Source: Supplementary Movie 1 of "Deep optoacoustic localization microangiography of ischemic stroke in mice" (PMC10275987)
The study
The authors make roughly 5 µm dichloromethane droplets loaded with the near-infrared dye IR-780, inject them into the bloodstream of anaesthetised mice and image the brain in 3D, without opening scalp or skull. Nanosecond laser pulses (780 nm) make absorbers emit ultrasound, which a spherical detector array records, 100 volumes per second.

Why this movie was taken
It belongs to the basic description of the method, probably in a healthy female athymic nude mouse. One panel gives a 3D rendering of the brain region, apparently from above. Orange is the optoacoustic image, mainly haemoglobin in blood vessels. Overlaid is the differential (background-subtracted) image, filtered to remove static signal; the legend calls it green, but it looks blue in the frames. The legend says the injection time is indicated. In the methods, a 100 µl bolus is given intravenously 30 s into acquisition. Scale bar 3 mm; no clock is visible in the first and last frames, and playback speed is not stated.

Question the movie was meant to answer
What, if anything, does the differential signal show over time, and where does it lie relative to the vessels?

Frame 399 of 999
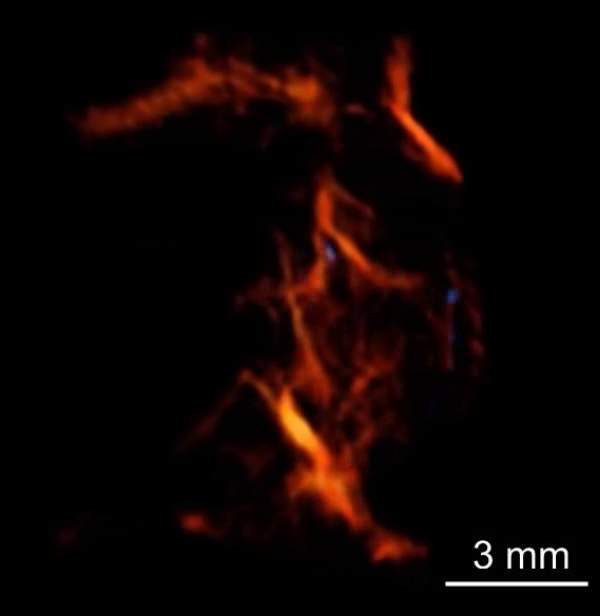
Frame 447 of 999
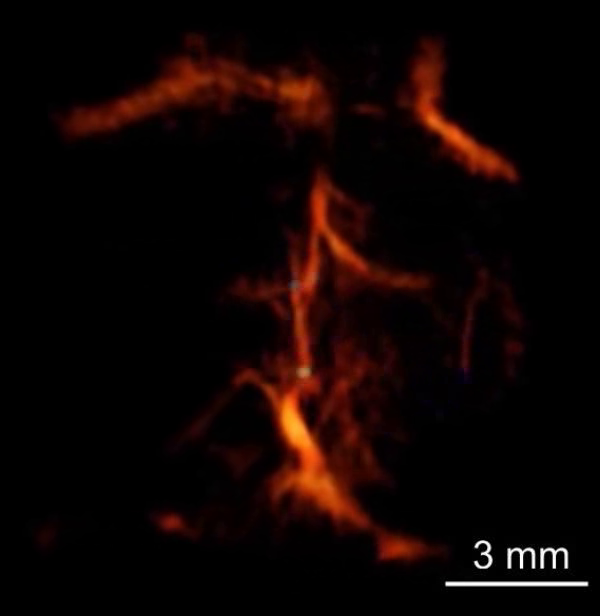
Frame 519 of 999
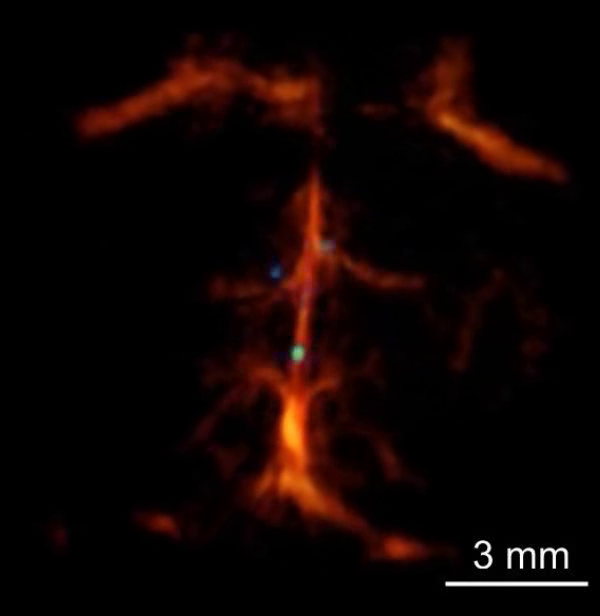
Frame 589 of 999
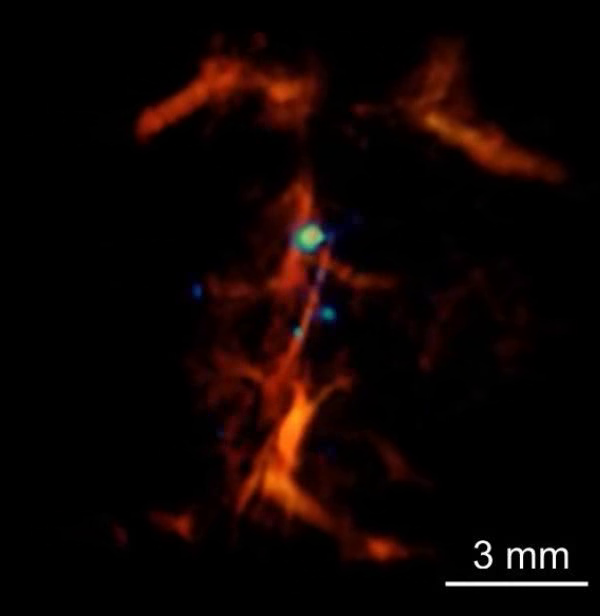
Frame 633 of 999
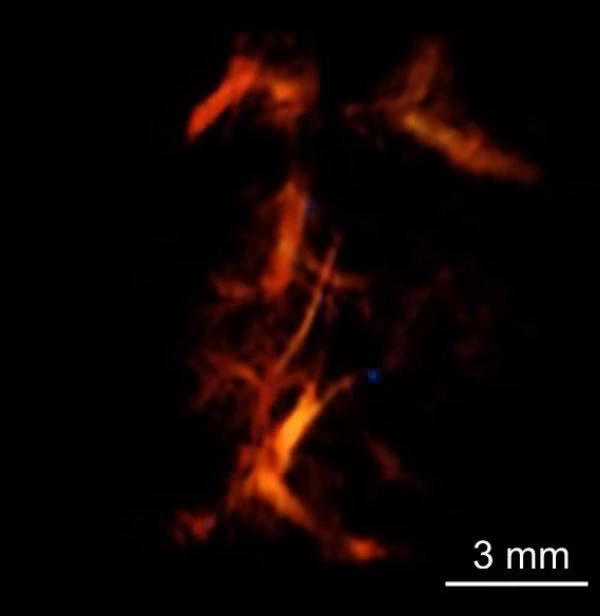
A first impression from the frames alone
Droplets from midline and lateral supplies converge on one cortical strip, possibly the ACA-MCA border zone. Seen: droplets leaving the slender vessel's caudal end run laterally and several stop about 1.3-1.5 mm out, sinking and dimming. Other droplets run caudally along the thin outer vessel and then bend medially over the same part of the cortex. Established: anterior and middle cerebral artery territories meet at a border zone joined by leptomeningeal anastomoses. Inference: opposing droplet streams that end close together could map this border, and so the collateral zone that matters in stroke, without a craniotomy. The notes report both streams but do not connect them.

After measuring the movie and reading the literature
Two opposed arterial streams face each other
In one mouse, dye droplets from the midline artery mostly flow outwards (30 of 34 tracks) and droplets from a side vessel mostly flow inwards (11 of 12), and the two streams are lost from view facing each other about 2 mm from the midline, which fits the ordinary border between two arterial territories.

The brain surface is fed from two sides: the anterior cerebral artery along the midline and the middle cerebral artery from the side. The first reader suspected that droplets in this movie show the two supplies meeting. What is missing should come first: there is no vessel map of this mouse, no directional repeat in a second mouse and no occlusion, and the first reader's own test, end points that adjoin in 3D, was only partly met.

The main movie rotates, which confuses paths, so I tracked droplets in Supplementary Movie 2, apparently the same recording seen from above and from the side. Droplets from the slender midline vessel rise to the surface and run outwards. Droplets in the thin outer vessel run caudally, then bend inwards. Of 12 tracks on the lateral side 11 move inwards; of 34 on the medial side 30 move outwards. The sign changes about 2.1 mm from the midline (1.5-2.3 mm). Few droplets appear in the strip between. Of 45 tracks none was verified to cross it, one stays unresolved.

The endings are less clean than the first reader implied. The midline stream slows by about 40%; the lateral slowing is not significant. Most droplets are still moving at about 14-15 mm/s when lost, and only 12 of 45 sink more than 0.3 mm. A few dive while staying over one point, as on entry into a penetrating arteriole. The nearest end points of the two streams are 0.63 mm apart. Processing may remove slow signal and the authors blame weak light for vanishing droplets, so fading cannot be read as stopping, and droplets might meet or cross unseen. None of this can create the reversal of direction.

The best explanation is ordinary: two arterial trees facing each other across their watershed. The paper names the midline vessel as the azygos pericallosal artery and labels ACA and MCA in Figure 2a. That the outer vessel here is an MCA branch is inferred. Figure 2a also shows a more anterior vessel that looks continuous between the trees.

The extension to collaterals fails on present evidence. BALB/c mice, with almost no ACA-MCA collaterals, still have a watershed line. A reviewer already raised flow reversal after occlusion, watershed shifts have been simulated from measured networks, and flow-direction maps through the skull exist.

The opposed streams are real in this one animal, and expected. The modest remaining value is methodological. The test would be signed velocity over the full 420 s in all five healthy mice, compared with vessel casts.

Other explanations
1. PCA rather than MCA or ACA supply on one side, caudally (about 8%). Nothing in the movie labels the vessels. Against: one stream can be followed from the named ACA trunk.
2. Inward lateral droplets are venous (about 7%). For: cortical veins drain towards the sagittal sinus; first tracked lateral droplet at frame 311, medial at 237. Against: they run caudally in one vessel, then branch, and are lost laterally without reaching the sinus in 12 of 12 tracks.
3. Linking errors make the reversal (about 2%). One mis-link was found. Against: inward bending is visible in raw frames 423-429.
4. Filtering or low light makes the strip look empty (about 3% as the whole account, about 60% as a contributor to fading). SVD filtering drops the first 20 components per 500 frames, which may remove slow droplets (inference); the authors blame low fluence for vanishing droplets. Against as the whole account: it cannot reverse direction of travel. It does mean the true streams could extend further and meet or cross unseen.

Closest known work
Nearest: PMC10621965 (opened, passages): two-photon networks and simulation at the MCA-ACA watershed line, surface arteries fed from either side, C57BL/6 with many and BALB/c with almost no collaterals; simulated MCA occlusion reverses collateral flow and shifts the line. Same concept and much stronger; needs a cranial window.
PMC11045747 (opened, passages): transcranial red-cell tracking with cortex-wide flow-direction maps. Almost the same capability, in widefield fluorescence; no watershed in the passages read.
PMC9048085 (opened, passages): transcranial 3D ultrasound localization, velocity signed in depth; no border in the passages read.
PMC10275987 (source, opened): same droplets and vessels, speed without direction.
PMC13087747 (search abstract only, not opened): ULM against LOT with a spherical array.
Left as new: only that signed droplet tracks in this non-invasive 3D optoacoustic recording show the sign change, in one mouse.

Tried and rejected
Border crossing: 2 candidates of 45; one a mis-link, one unresolved because of a missing frame. Border as a line of slow flow: weak correlation only. Droplets stopping: rejected for most, since they are still moving at about 14-15 mm/s when lost. Right hemisphere as a mirror: 10 medial tracks reach 0.8-1.9 mm, but no lateral stream is detected, so it cannot test convergence. Arrival order: not decisive.

